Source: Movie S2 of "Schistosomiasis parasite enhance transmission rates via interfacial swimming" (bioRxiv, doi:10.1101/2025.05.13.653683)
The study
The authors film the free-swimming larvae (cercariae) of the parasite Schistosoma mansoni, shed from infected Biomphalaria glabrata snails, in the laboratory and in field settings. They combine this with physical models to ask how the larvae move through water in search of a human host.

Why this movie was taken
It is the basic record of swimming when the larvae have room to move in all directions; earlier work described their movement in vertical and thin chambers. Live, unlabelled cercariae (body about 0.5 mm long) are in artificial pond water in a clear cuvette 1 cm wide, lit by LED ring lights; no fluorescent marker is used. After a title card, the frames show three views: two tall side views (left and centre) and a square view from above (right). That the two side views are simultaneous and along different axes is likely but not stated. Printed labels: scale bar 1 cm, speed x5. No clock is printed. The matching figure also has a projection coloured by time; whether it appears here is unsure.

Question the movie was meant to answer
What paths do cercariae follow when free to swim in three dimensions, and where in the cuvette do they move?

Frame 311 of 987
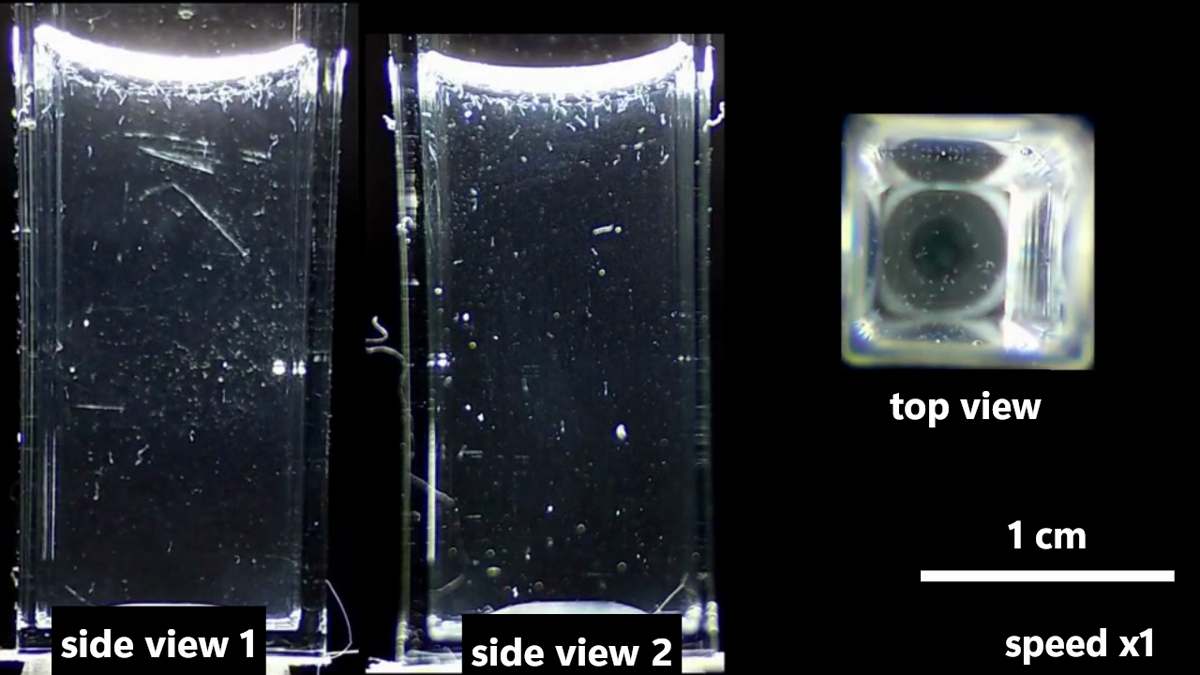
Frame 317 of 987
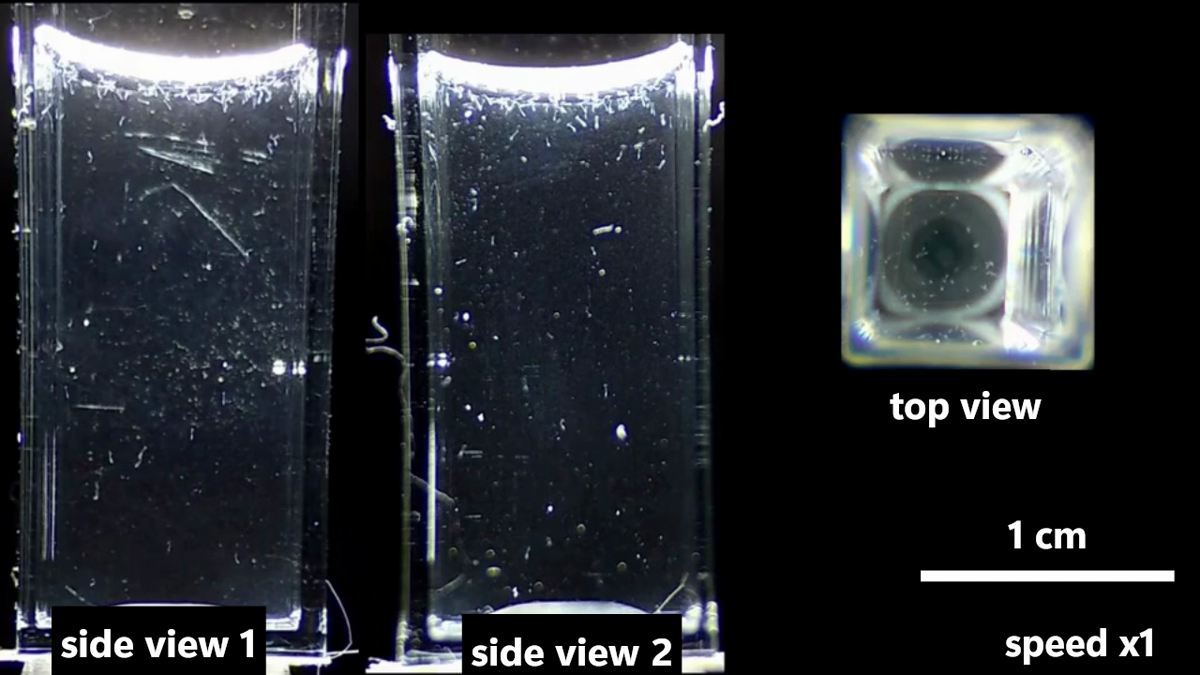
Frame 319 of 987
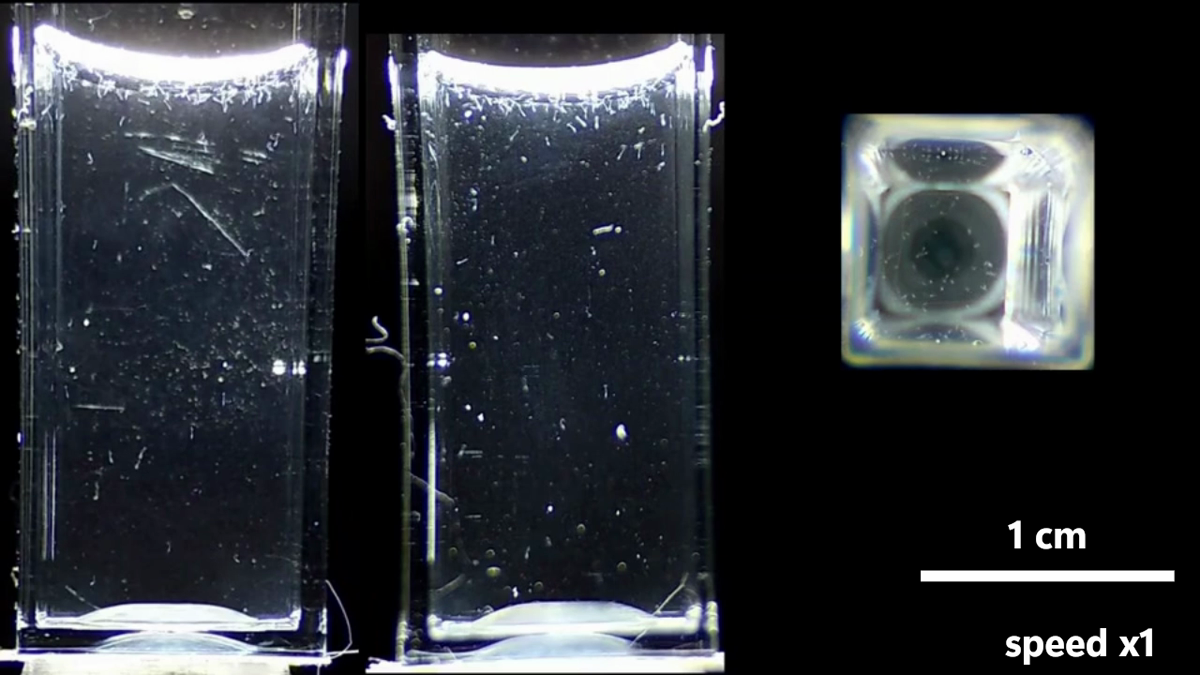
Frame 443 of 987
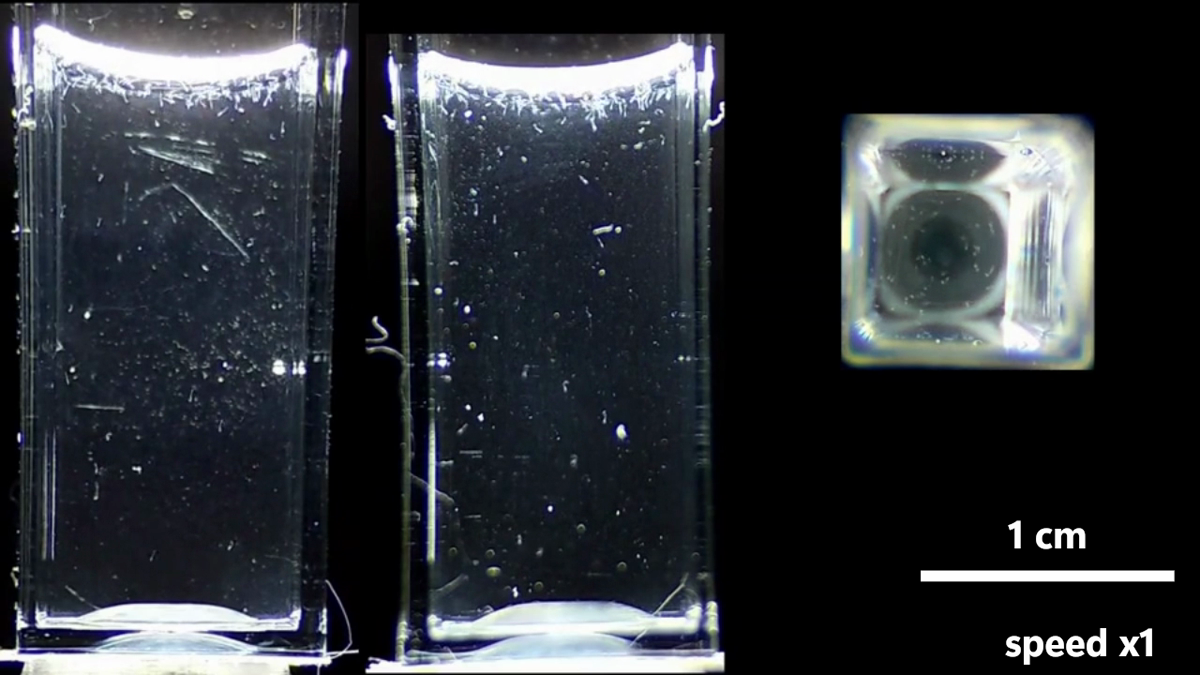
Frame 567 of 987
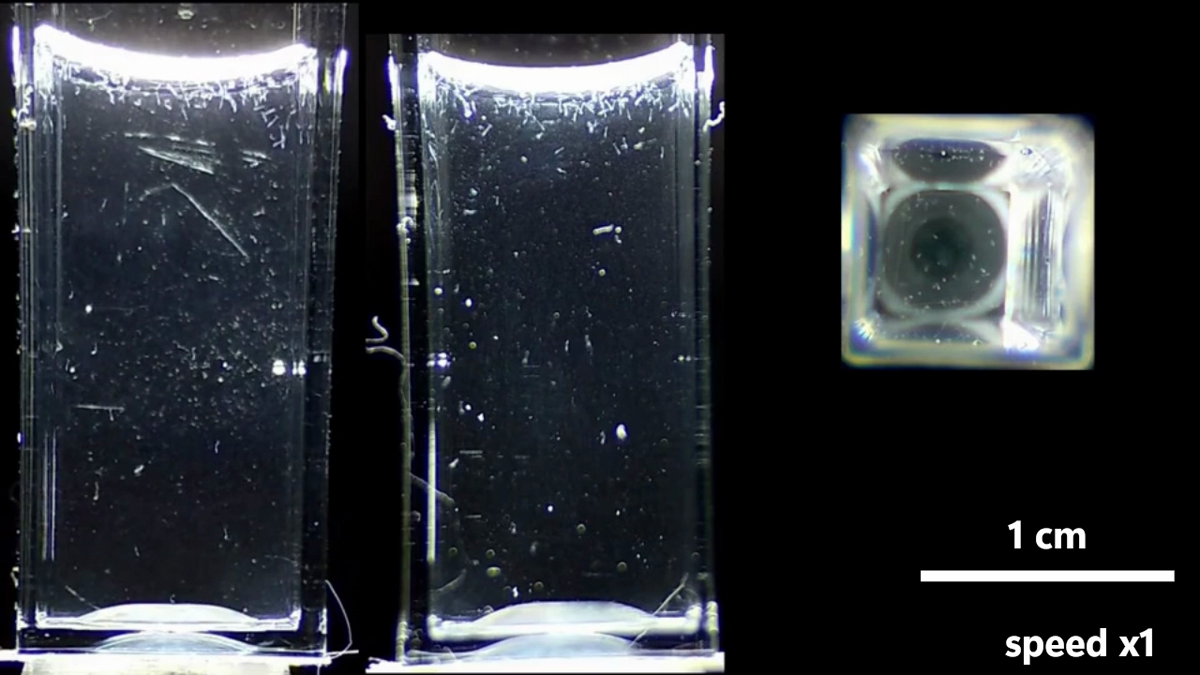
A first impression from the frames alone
Larvae leave the surface layer, dive, level off and swim back up along smooth U-shaped paths. Seen: one larva completes a U about 2.5 mm deep and 4.5 mm wide (279-525). A second plunges, turns sideways and starts to climb (575-767). A third makes the descending half (955-987). The bend takes a few hundred real-time frames, is several-fold faster than the drifting particles and has no obvious stop. Established: the usual account is bursts of upward tail-first swimming alternating with passive, roughly vertical sinking, and a powered downward leg with wide sideways travel does not fit it well. Inference: a larva tipped downward may keep beating while its heavier body slowly rights it, so the U would be a passive gravitational turn. Active steering is the alternative. If the larva swims tail-first throughout, its tail must point down during the dive, against the resting posture.

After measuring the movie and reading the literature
Larvae's U-shaped dives: real, already the paper's result
Schistosome larvae can dive from the water surface, level off and swim back up in smooth U-shaped paths, and the paper that released the movie already names this "U-swimming" and explains it by the slow righting of a larva whose body is heavier than its tail.

Missing first: no density, rotation or light control was filmed, so the cause of the turn is untested, and my test of which end leads failed its control. What follows is kinematics from three larvae.

The U-shaped paths are real. In 3 of 3 tracked bends a larva descends, levels off and begins to climb in a smooth curve; 2 of 3 are near-complete Us. The clearest descends 2.6 mm and climbs again 4.5 mm away in 8.1 s. The track is unbroken, and a depth-matched track in the other side view (r = 0.996) rules out a projection effect or two animals. It never slows below 0.65 mm/s while small particles drift at about 0.14 mm/s, so it swims. A second U (1.8 by 4.4 mm) is seen in side view 1 only. The first reader's second larva is real, but its steep plunge is partly an effect of viewing angle. Supplementary movie 4, one of three other movies opened, shows the same behaviour.

A heavy-ended larva beating steadily should turn fastest when level. The righting model fits 3 of 3 bends well, but beats a constant-rate turn clearly in only 1 of 3 (0.03 against 0.08 mm residual). Even there, agreement is incomplete: in the steepest part of the dive it turned at 2 degrees per second where the model predicts about 10-15. The righting rate also differs twofold between larvae (0.38-0.74 per s). Passive righting is the best explanation, at about 75%; active steering is not excluded, and tail-first diving is not shown.

None of this is new. The paper names the mode U-swimming, draws it in Fig. 1D, fits it in Figs 2F-G and S8 for 14 trajectories overall, and states the same mechanism, with a righting torque proportional to the cosine of tilt and no neural control. Fig. 1C appears to include the climbing leg of larva 1 itself (matched by eye). Figs S4, S5, S9 and S10 were not opened, so my righting rates were not compared with the authors' values. The only addition here is the comparison with constant turning, decisive in one larva.

One leftover: a single mid-water larva bends its tail and wanders within about a millimetre for 24 s without climbing. It may be weak, or alternate beating with sinking, and it was not tested against local flow.

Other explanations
Active steering or an actively held bend (about 22%): for, a constant turn is not excluded in 2 of 3 bends, and larva 1's steep-dive turn is slower than the righting model predicts; against, in 1 of 3 a constant turn fits clearly worse. Steering that varies with tilt cannot be excluded by kinematics.
Carried by convection (about 2%): a roll exists in the cuvette, but small-particle drift is 0.14 mm/s against 0.65-1.03 mm/s for larva 1. It could still bend the path slightly.
Two larvae stitched together or projection (below 1% for larva 1; higher for larva 2, whose views share only 23 frames; untested for larva 3, seen in one view).
Editing artefact: large frame changes only at 61 (end of title card) and 317 (labels removed); larva 1's path is smooth through 317.

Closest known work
Nearest: the source preprint 10.1101/2025.05.13.653683 (opened: text passages and figures): same movie, same behaviour, same mechanism, 14 fitted U-swims. What is left as new is only a comparison with constant-rate turning, decisive in 1 of 3 bends; I did not find that comparison in the parts I read.
PMC9586295 (opened, passages): a marine alga, Heterosigma akashiwo, with gravitational reorientation; same principle, different organism, about sharp turns at walls.
PMC2442878 (opened, passages): mentions a cyclical suite of cercarial swimming behaviours, no U path in the passages.
PMC2632657 (not opened, abstract opening only): schistosome cercarial swimming traits.
The group's earlier upward-swimming and sinking papers (refs 23, 24) were not found in the searches; known here only as the preprint cites them.

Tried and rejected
Deciding which end leads from brightness along the path: the resting control is clear (-0.24 +- 0.02 along the downward axis, one hanging larva) but the upward swimmer gives nearly zero (0.03 +- 0.02), so the test fails for moving larvae. Reading larva 2 from side view 2 alone: misleading. Separating steering from righting in larvae 2 and 3: not possible with these arcs. Drift of larger blobs reached 0.42 px/frame (about 0.5 mm/s) at the 90th percentile, but that class includes larvae, so only small particles were used for flow. Literature searches returned no closer paper.

